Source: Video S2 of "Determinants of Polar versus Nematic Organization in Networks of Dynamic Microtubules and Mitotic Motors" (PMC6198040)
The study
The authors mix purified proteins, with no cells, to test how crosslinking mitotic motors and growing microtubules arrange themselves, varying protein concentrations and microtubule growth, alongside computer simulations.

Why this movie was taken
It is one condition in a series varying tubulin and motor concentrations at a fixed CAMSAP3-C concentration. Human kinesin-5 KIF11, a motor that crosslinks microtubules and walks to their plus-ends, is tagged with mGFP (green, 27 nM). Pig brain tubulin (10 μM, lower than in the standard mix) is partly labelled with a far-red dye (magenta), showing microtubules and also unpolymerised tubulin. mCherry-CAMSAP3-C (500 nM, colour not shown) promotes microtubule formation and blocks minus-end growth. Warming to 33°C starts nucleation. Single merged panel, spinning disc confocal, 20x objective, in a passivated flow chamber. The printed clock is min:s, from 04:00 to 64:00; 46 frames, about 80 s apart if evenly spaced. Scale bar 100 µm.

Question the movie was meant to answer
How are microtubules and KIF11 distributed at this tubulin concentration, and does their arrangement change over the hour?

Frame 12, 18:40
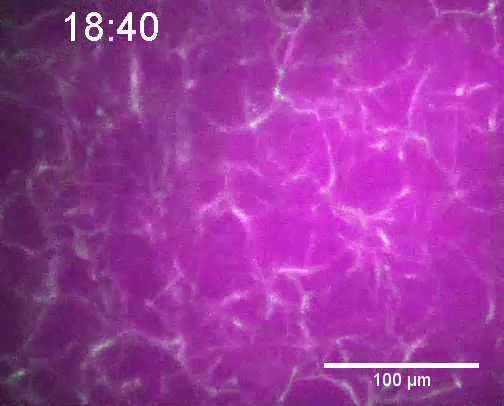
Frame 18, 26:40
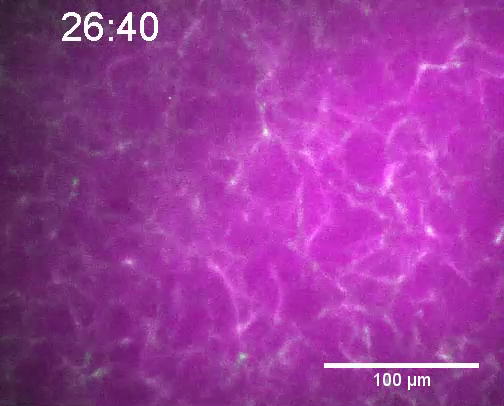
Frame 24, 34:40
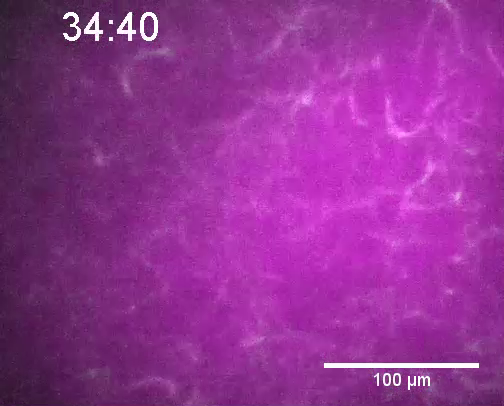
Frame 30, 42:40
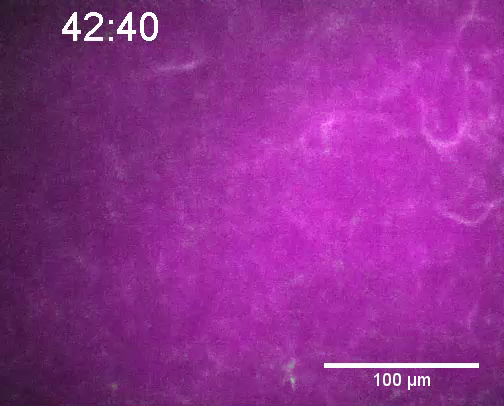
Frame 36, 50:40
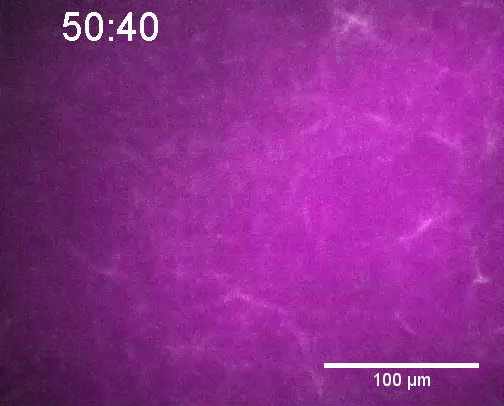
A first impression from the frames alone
A connected KIF11-microtubule network forms within about 17 min, then leaves the imaged plane without a visible aster or nematic end state. Frames: bundles and junctions span the field at 16:00-18:40, thin from about 29:20, and are few and faint by 64:00, while tubulin haze persists. Established: crosslinked active networks can contract, settle or coarsen, and microtubules shrink when free tubulin or GTP falls. Inference: the network may be transient near the polymerisation threshold, from GTP depletion, slow CAMSAP3-C turnover or motor-driven shrinkage, or it may have condensed at another depth. My notes compared haze loss with companion movies and found bleaching too small to explain the loss. The background does not predict disappearance, and a defocused endpoint could be misread as 'no organisation at low tubulin'.

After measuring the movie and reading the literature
Transient motor-microtubule network; movie jumps view near 34 minutes
In this one movie at low tubulin, a web of microtubules and KIF11 motors builds up within about 16 minutes and then fades, which the authors themselves report, but the movie also switches abruptly to a different view (probably another depth) at about 34 minutes, so the late frames do not follow the same bundles.

This rests on one movie, one field and one displayed plane. Whether the network vanished from the whole chamber, and why, cannot be tested here.

At 10 uM tubulin and 27 nM KIF11, short bundles appear within minutes, join into a web and then fade. KIF11 bundles cover 4.4% of the field at 04:00, 13.6% at 16:00, 5.7% at 33:20 and 0.2% at 64:00. With a threshold scaled to local brightness the fall is smaller but clear in both channels: KIF11 14.0 to 1.6%, tubulin 8.6 to 1.5%. No persistent aster or thick aligned bundle is visible at the end. Tubulin structures persist in three of three experimental companions, which differ in motor or protein concentrations.

The first reader missed a break. Between 33:20 and 34:40 the pattern is replaced in both channels. Neighbouring frames correlate at about 0.8 on either side and 0.28 across it, and shifts of up to 120 pixels do not recover a match. Tubulin coverage hardly changes across the break, which suggests a new view rather than a collapse. Video S3, one of three companions, changes view similarly one frame later on its clock. Several planes 12.5 um apart were recorded and single planes shown. I infer a change of focus or displayed plane. Comparing 18:40 with times after 34:40 therefore mixes two views.

The break does not account for the loss: over half the coverage has gone before it, bundles do not blur, and fading continues afterwards. Bleaching alone is unlikely because tubulin contrast is kept in the companions. The motor channel is weaker evidence: it also fades in two of three companions.

Several measurements went against my first reading. The surviving network spreads in the plane in 29 of 29 tracked intervals, about 1% of area per 80 s, but similar spreading occurs for stretches of two of three companions and is mostly along one axis, so flow or drift may explain it. Early contraction is barely above error.

The paper reports the phenomenon directly. It says foci dissolved with 'relaxation and disengagement of the network', titles the video accordingly, heads Fig 3D 'contraction -> relaxation' and makes it a class in Fig 3G. Disappearance was unexpected only from the background supplied. GTP loss, CAMSAP3-C turnover and motor-driven shrinkage remain untested. The finding is ordinary for this paper; what is added is a warning about the break at 34 min.

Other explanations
1. Network left the plane or condensed elsewhere (0.2 as main cause). For: the 23->24 switch; only one plane displayed; nematic networks at 30 uM are three-dimensional (Fig S2C). Against: loss in both channels before and after the switch without ridge broadening; authors had other planes.
2. Bleaching alone (0.05). For: haze 10th percentile falls about 18%, and green contrast falls in 2 of 3 companions (Video S1 to 0.52, HSET to 0.24 of maximum), so green fading alone is not evidence of dissolution, nor is the KIF11/tubulin ratio (2.0 to 0.85 here, 2.6 to 0.70 in Video S1). Against: brightness-scaled coverage falls in both channels, and tubulin contrast is kept in 3 of 3 companions.
3. Depolymerisation from nucleotide or tubulin loss (0.3 as contributor). For: 1 mM GTP and 1.5 mM ATP with no regeneration system described. Against: 3 of 3 companions keep tubulin structures. Haze mixes free tubulin with unresolved microtubules, so polymer mass is unmeasured.
4. Spreading is flow or drift (0.6): mostly along x (about +0.9% of +1.2% in frames 24-31), with similar magnitudes in 2 of 3 companions.

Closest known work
Nearest: PMC6198040 (source; opened): same movie, same phenomenon, named as a class. Left over: a coverage time course and the unreported view break.
PMC9388136 (opened, keyword passages only): KIF11/HSET opposing-motor networks, docetaxel among reagents; no hit describing dissolution.
PMC9835929 (opened, keyword passages only): kinesin-4 networks that contract or extend; no hit describing dissolution.
PMC10014072 (opened, keyword passages only): light-driven motor-microtubule assemblies; no hit describing dissolution.
PMC6037785 (abstract only): HSET asters need soluble tubulin; different motor and outcome.

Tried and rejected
Defocus as the whole cause: ridges do not broaden. Lateral jump at 23->24: +/-120 px search failed in both channels. KIF11/tubulin ratio as evidence of motor release: same fall in Video S1. Dilation as a signature of relaxation: full companion tracking found similar stretches in 2 of 3, whereas my earlier sparse sampling had looked merely mixed. My earlier statement that companions keep or gain contrast is true for tubulin only; green falls in 2 of 3. Frames 14-16 as a plane change: same structures, shifted. A first divergence script returned nothing. The dip in overall brightness at frames 41-42, recovering by 43, was not interpreted.

